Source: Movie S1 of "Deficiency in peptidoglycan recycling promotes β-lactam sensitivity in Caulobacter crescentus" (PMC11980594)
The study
The authors study how Caulobacter recycles fragments of its peptidoglycan cell wall. They compare wild-type cells with mutants lacking genes such as sdpA (a soluble lytic transglycosylase, which cuts peptidoglycan) or ampG (an inner-membrane permease), with and without β-lactam drugs, which block cell wall synthesis.

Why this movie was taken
It is one of six time-lapse movies, pairing wild type and the sdpA deletion mutant in each of three β-lactams (ampicillin, cephalexin, mecillinam). This one is wild-type strain CB15N with ampicillin, 40 µg/ml according to the supplement and figure legend (the main text says 30 µg/ml). Cells were diluted in PYE medium, grown for 2 h at 30°C, then placed on a PYE agarose pad containing the drug and imaged for up to 12 h at 30°C. Single panel, transmitted light with DIC-like relief shading; no fluorescent marker. No clock or scale bar is visible in the first and last frames; the frame interval is not stated.

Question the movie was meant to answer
How do the growth, division, shape and integrity of wild-type cells behave over time in ampicillin?

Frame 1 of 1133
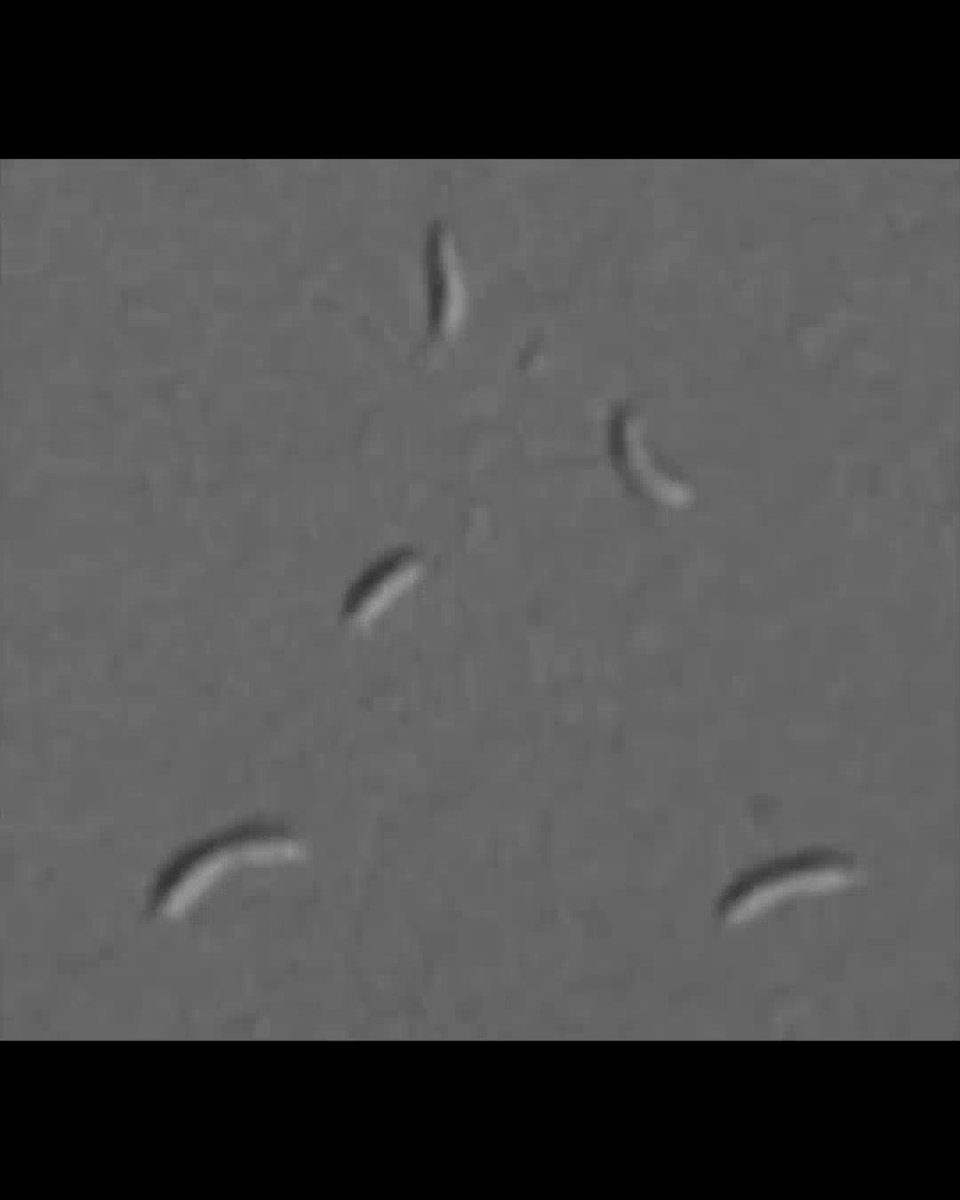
These five wild-type Caulobacter cells have just met ampicillin and still look healthy. Each is a smooth, slender, curved rod with an even outline, without bulges, blebs or ghost-like loss of contrast, so their walls are still holding turgor.

The shape comes from the peptidoglycan sacculus, a mesh of glycan strands cross-linked by peptides, and the curvature from crescentin, a filament along the inner curve. To grow, a cell must cut this mesh and insert new material, first along its body and then around the FtsZ ring at the division site. Lytic transglycosylases such as SdpA do part of the cutting, and AmpG imports the released fragments for reuse.

Ampicillin acylates the penicillin-binding proteins that cross-link new strands, so continued cutting without adequate cross-linking could weaken the wall. From other work, wild-type Caulobacter also makes BlaA, a β-lactamase that destroys ampicillin. The movie therefore tests whether synthesis and drug breakdown together keep pace with the attack.

The cells' lengths differ about twofold, as expected of an unsynchronised population: the shortest is probably recently born, and the longest, a wide arc, is probably nearer division, although no clear constriction is resolved. One frame cannot show whether any of them is growing.

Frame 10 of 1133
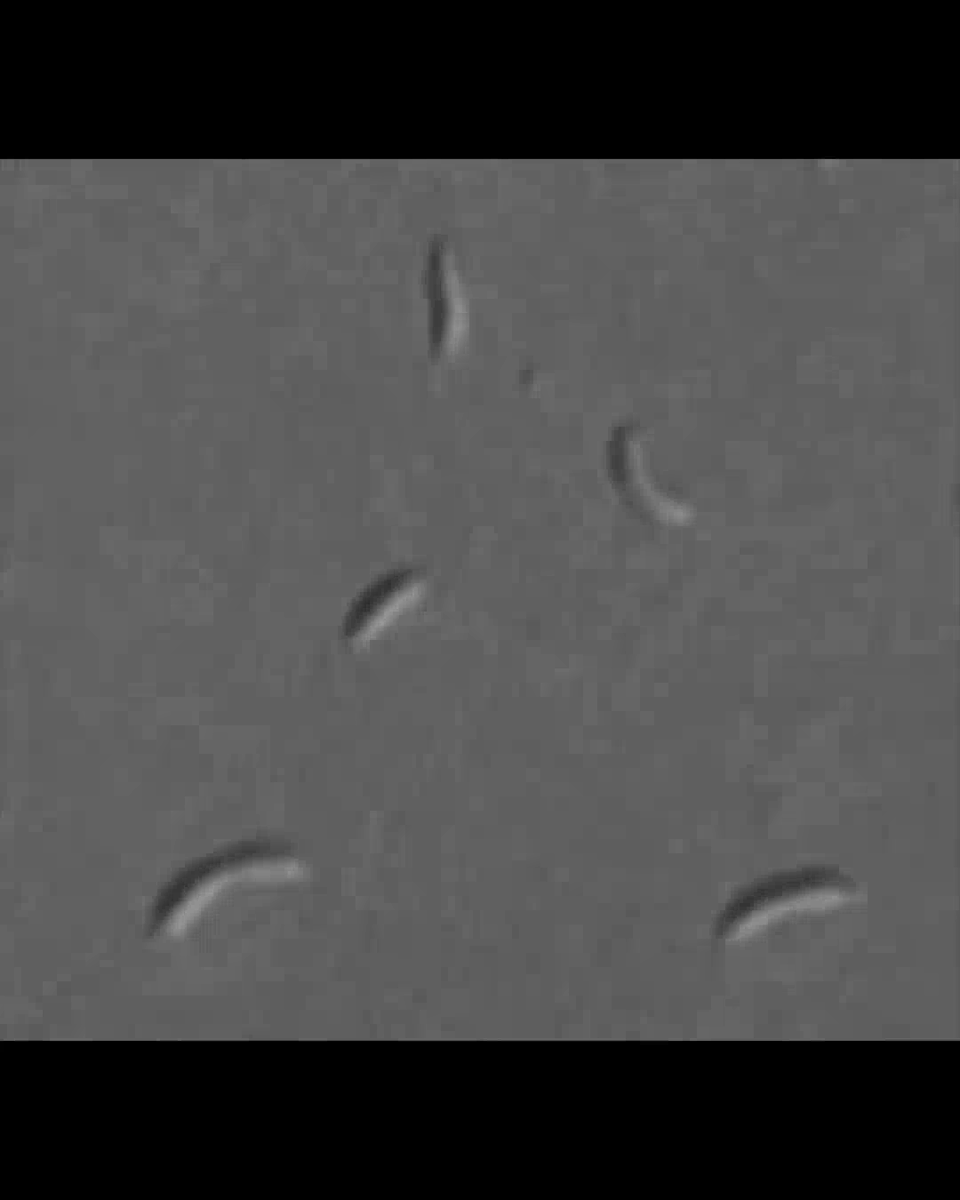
The five cells show no measurable response to ampicillin yet. Each keeps its length, width and curvature, with no bulge, new constriction or loss of contrast, so the walls still hold turgor. All five move together by the same amount, which is drift of the field rather than motility.

This does not mean growth has stopped. If the 1133 frames span about 12 h evenly, only around six minutes have passed. Wild-type Caulobacter in PYE doubles in roughly 90 minutes in other work, so a cell would lengthen by only about 5%, close to what this image can resolve.

Ampicillin may already be reaching the periplasm and acylating some penicillin-binding proteins, but the existing cross-linked sacculus would keep bearing the load until enough faulty material is inserted or old wall is cut. BlaA may also be destroying drug there. An intact outline this early cannot separate resistance from delayed damage.

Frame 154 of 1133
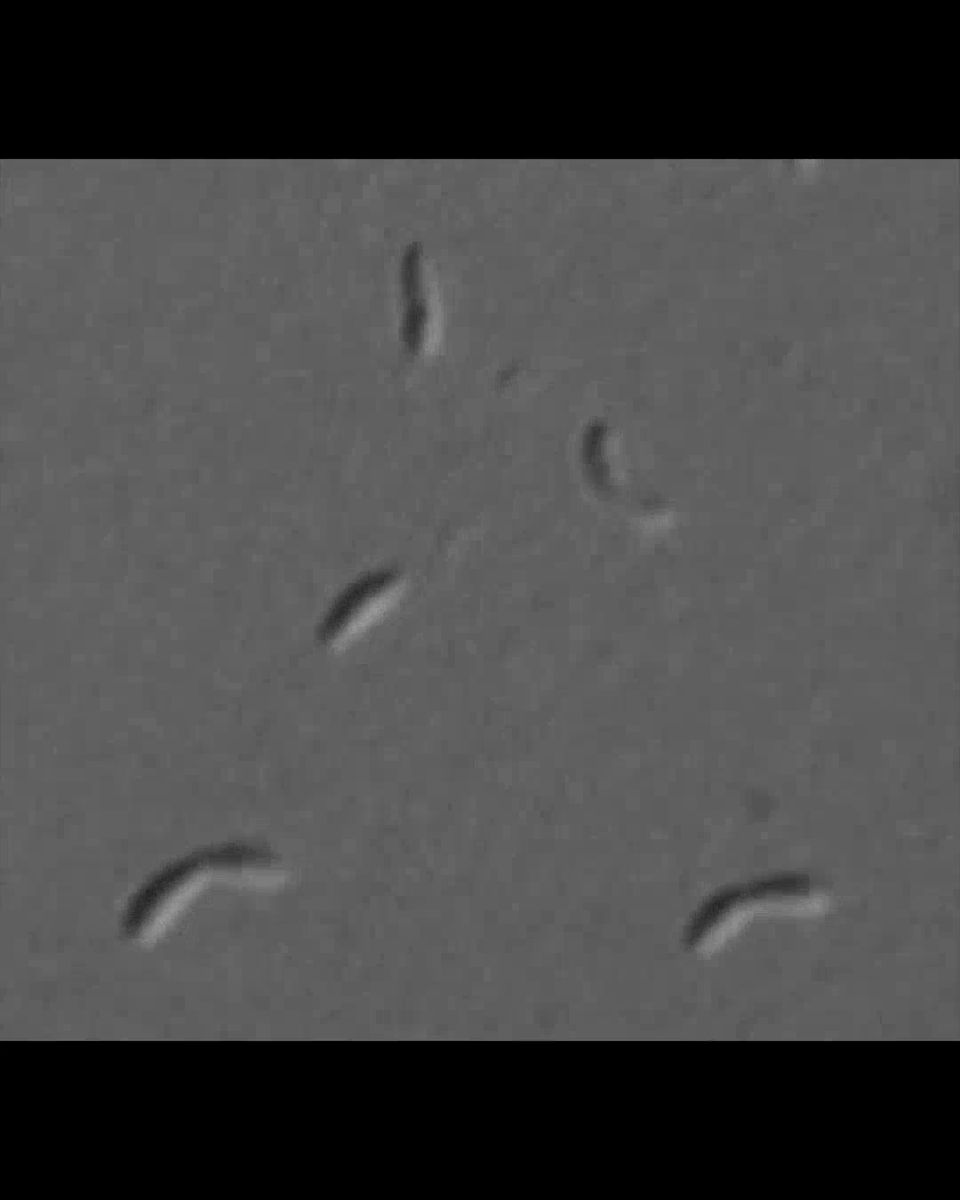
The longer cells are probably beginning to divide in ampicillin. In both long cells the smooth arc turns into two straighter arms meeting at a shallow bend near midcell, which sharpens gradually. The uppermost cell gains a faint notch. The strongly curved cell fades gradually across its middle without turning or narrowing, so drifting focus explains the fade better than a constriction, and the same drift may exaggerate the other cells' dips. The shortest cell stays smooth, as expected if it is younger.

FtsZ-guided enzymes are probably remodelling peptidoglycan into new poles. If so, enough cross-linking by the division transpeptidase FtsI (PBP3) survives, perhaps because BlaA is removing drug. A midcell kink from locally weakened wall is still possible, since no daughters have separated. No cell bulges or lyses.

The measurable cells have lengthened by about 0–10%, far short of a doubling. Even spacing over 12 h would make this interval about 90 minutes, so either growth is slow or that timescale is too long; these frames cannot distinguish them.

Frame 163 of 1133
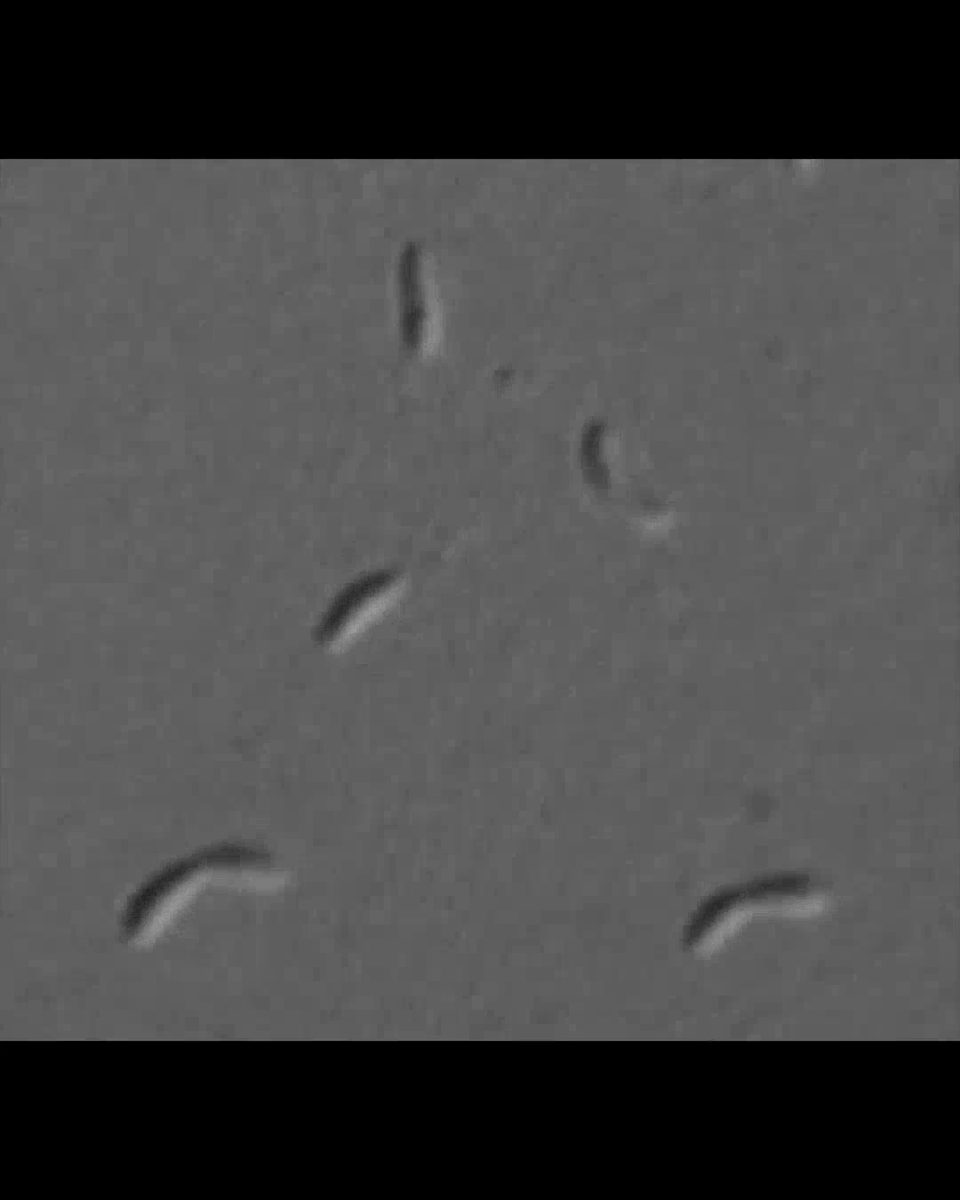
The five cells hold steady over this short interval. None lengthens measurably, separates, bulges or loses contrast, and the midcell dips in the two long cells get no deeper. The notch in the uppermost cell varies only as much as it does between neighbouring frames, so it remains weak evidence of constriction.

If the frames are evenly spaced over 12 h, only about six minutes have passed. In other work, Caulobacter constriction takes tens of minutes, because FtsZ-guided enzymes must build two new poles while hydrolases split the wall between them. A pause this short therefore fits slow division as well as division stalled by ampicillin acting on FtsI.

The bent midcell regions keep their width without ballooning, so whatever remodelling is under way has not left a weak spot that yields visibly to turgor. That slightly favours orderly constriction over local wall failure, but only separated daughters would settle it.

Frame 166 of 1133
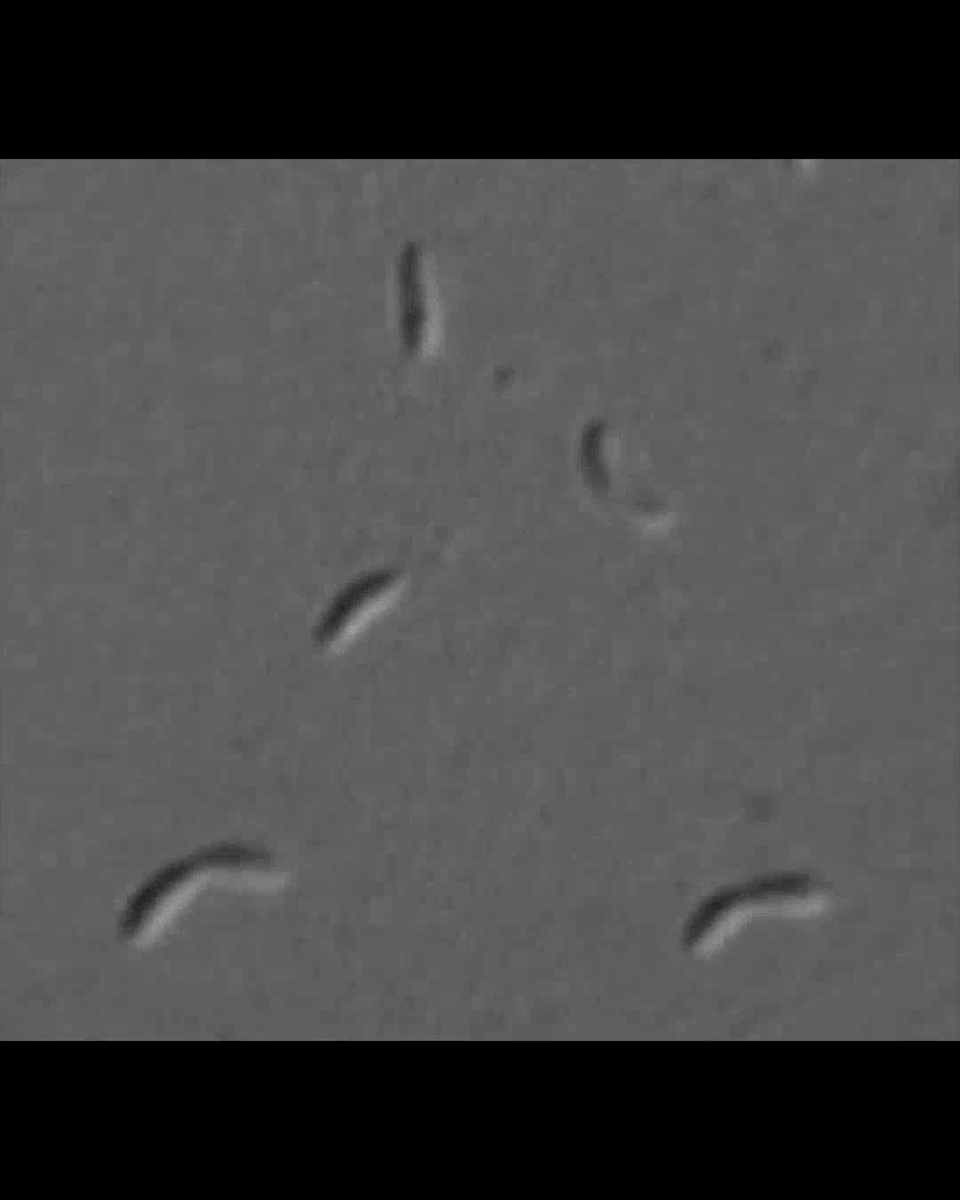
The movie gives no new information about the five cells here. It repeats each exposure for about six frames, and these two frames appear to belong to the same one, so their identical lengths, bends and contrast say nothing about growth, constriction or the speed of any drug effect. The last reliable statement remains that every envelope was holding turgor when this exposure was taken.

A faint thread continues outward from one pole of the shortest cell, roughly in line with its long axis. It may be a stalk, the thin envelope extension Caulobacter builds at its old pole, although it is close to the noise. If so, this is a stalked cell rather than a swarmer. That still fits recent birth, because division yields one of each and the stalked daughter can begin replicating its chromosome at once.

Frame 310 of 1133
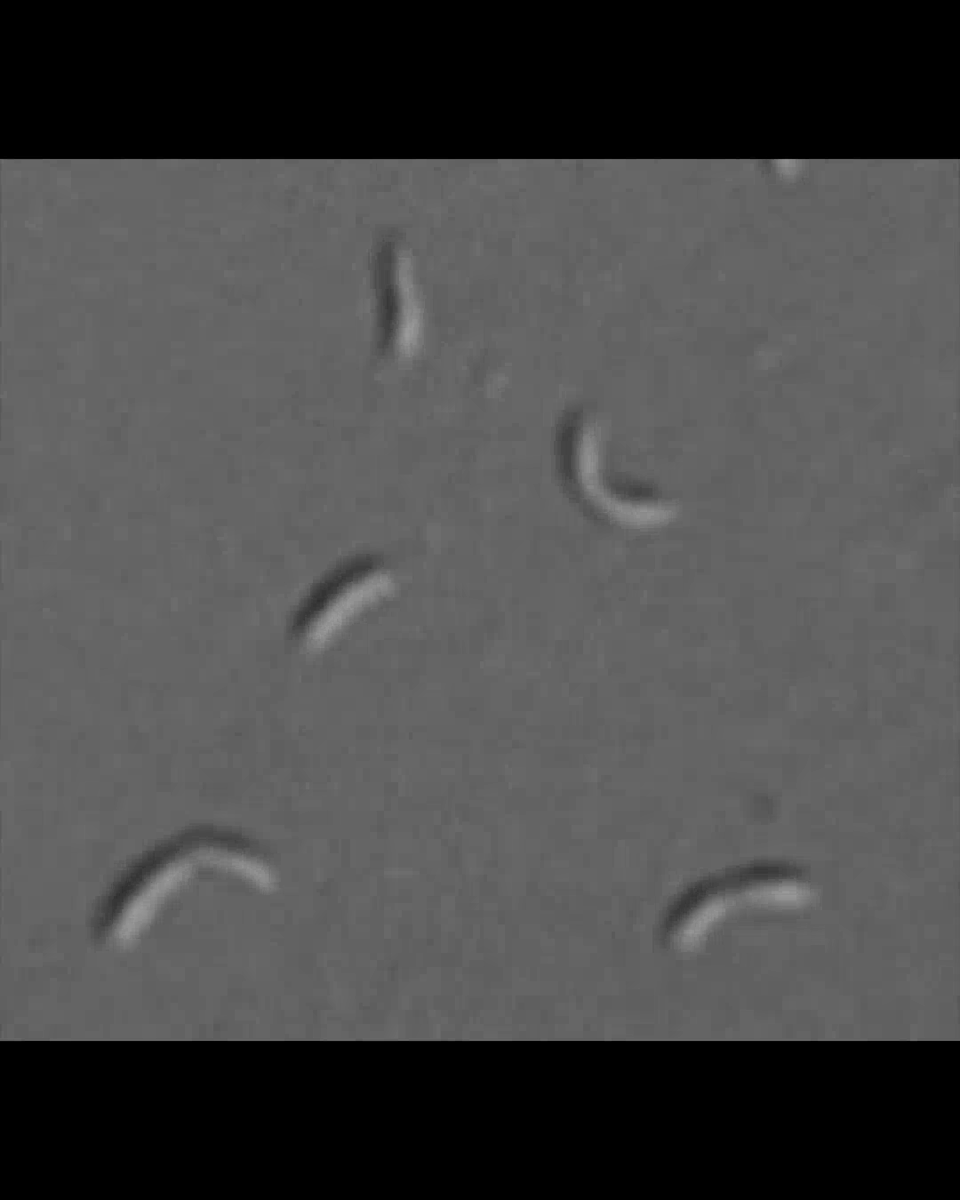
The cells keep growing slowly in ampicillin, but none completes division. The strongly curved cell gains most length, roughly 15%, and the longer of the two long cells about a tenth; the others gain less. In the longest cell the shorter arm swings gradually inward, turning a broad arc into a sharp bend off midcell.

That bend could be a division site becoming flexible, growth on one side of the wall, or elongation against the agarose. The other long cell's dip looks softer, but it softens in one step when the focus changes early in the interval, so this is optical; its bend persists without deepening. The same focus step restores an unbroken body to the strongly curved cell, so its earlier faded middle was not a constriction.

If frames are evenly spaced over 12 h, over three hours have passed since the start without separation, suggesting that growth and division are slow here. The even widths and absence of bulges or lysis suggest that cross-linking still keeps pace with wall cutting, perhaps helped by BlaA.

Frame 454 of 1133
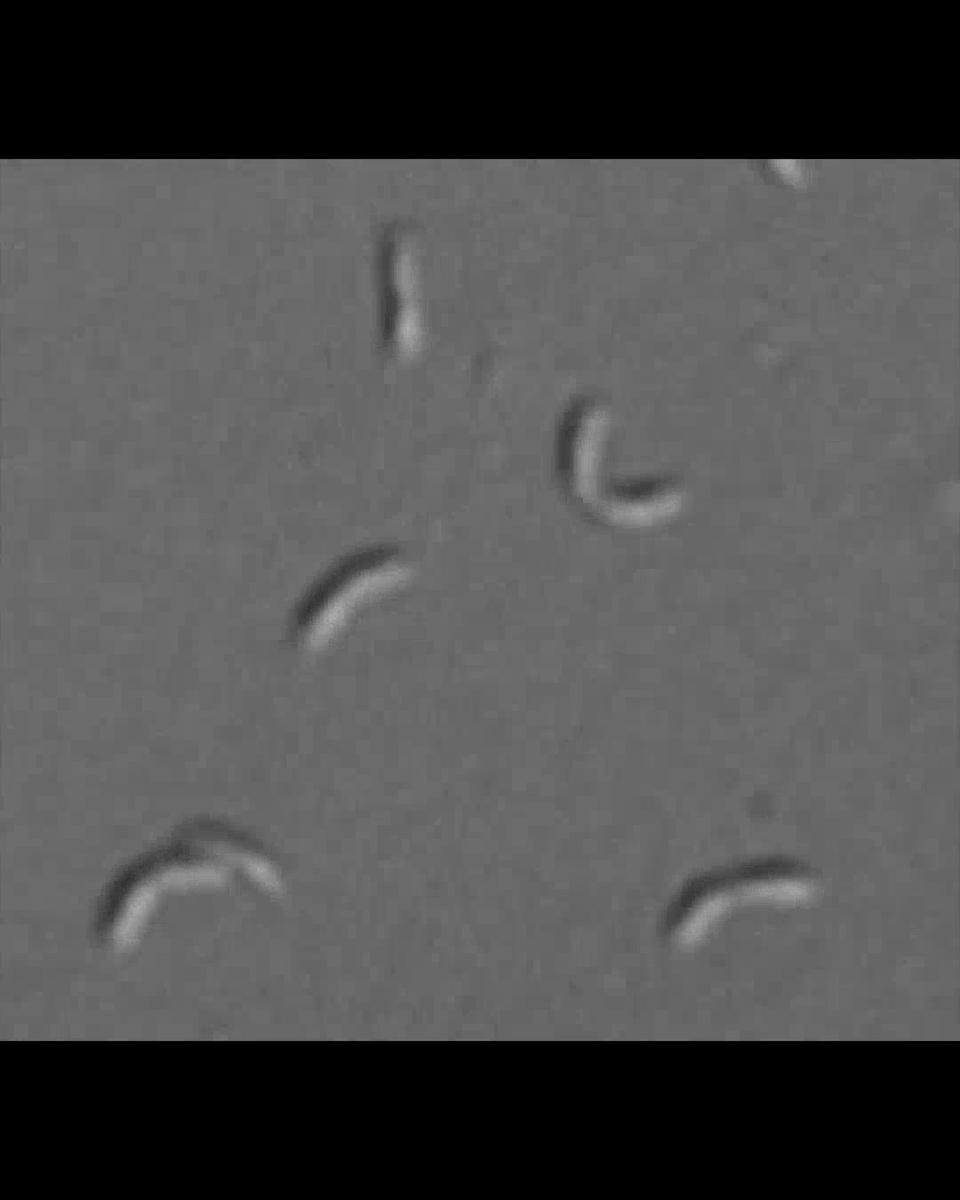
The longest cell completes division in ampicillin, the first clear division in this movie. Its bend sharpens into a corner, then the two arms come apart at about two thirds of the interval and their new ends slide past each other until they overlap side by side. The off-midcell bend was therefore the division site.

Enough septal cross-linking, probably by FtsI, must have survived to build two closed poles, and hydrolases must have split the wall between them. The sliding probably reflects continued elongation against the agarose, plus release of strain at the bend. The daughters are unequal, as is normal for Caulobacter: the longer one is probably the stalked daughter, though no stalk is resolved.

The shortest cell and the strongly curved cell each lengthen by roughly 15%, and the uppermost cell by somewhat less; the other long cell barely changes. Growth remains slow if frames are evenly spaced over 12 h. Both daughters and the other cells keep rod shape and contrast, consistent with BlaA limiting the drug's effect, though nothing here shows BlaA directly.

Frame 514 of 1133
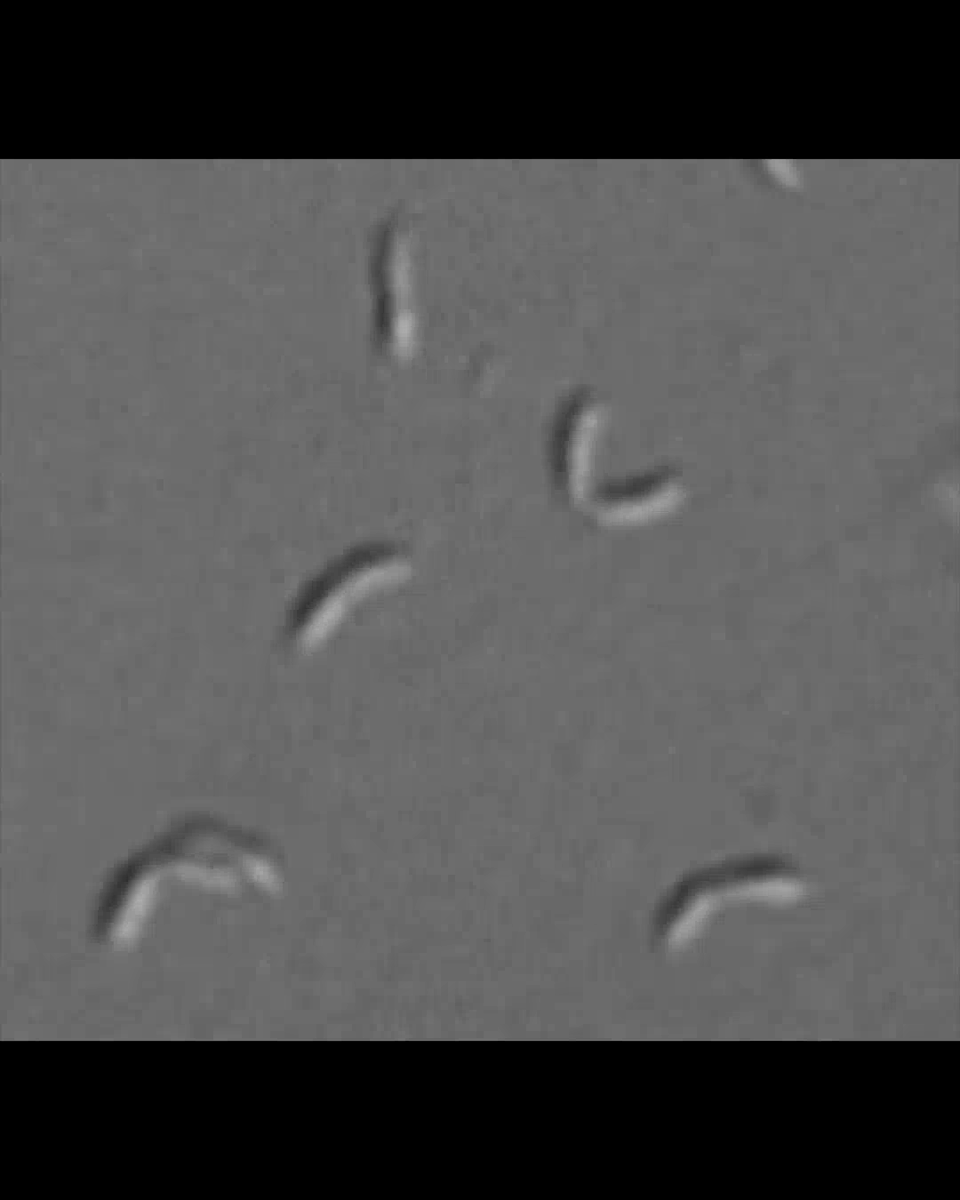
The strongly curved cell is probably the next to divide. Its rounded bend gradually tightens into a corner between two straighter arms, and by the end the bright face narrows and almost breaks there. The longest cell showed the same sequence before its daughters separated, so the corner is probably a late constriction, with FtsZ-guided enzymes closing new poles and hydrolases splitting the shared wall. A sharp hinge could also lose contrast optically as its angle to the DIC shear changes, and the two arms have not yet moved apart.

The separated daughters stay side by side, but the longer one bends more sharply where its sister lies against it, and a gap opens between them. Neighbour contact and growth against the agarose could force that bend; a new division site is also possible.

The other long cell's midcell bend sharpens slightly. The remaining cells barely change over what would be about 38 minutes with even spacing, so growth stays slow. No cell bulges or lyses, so the walls still hold turgor.

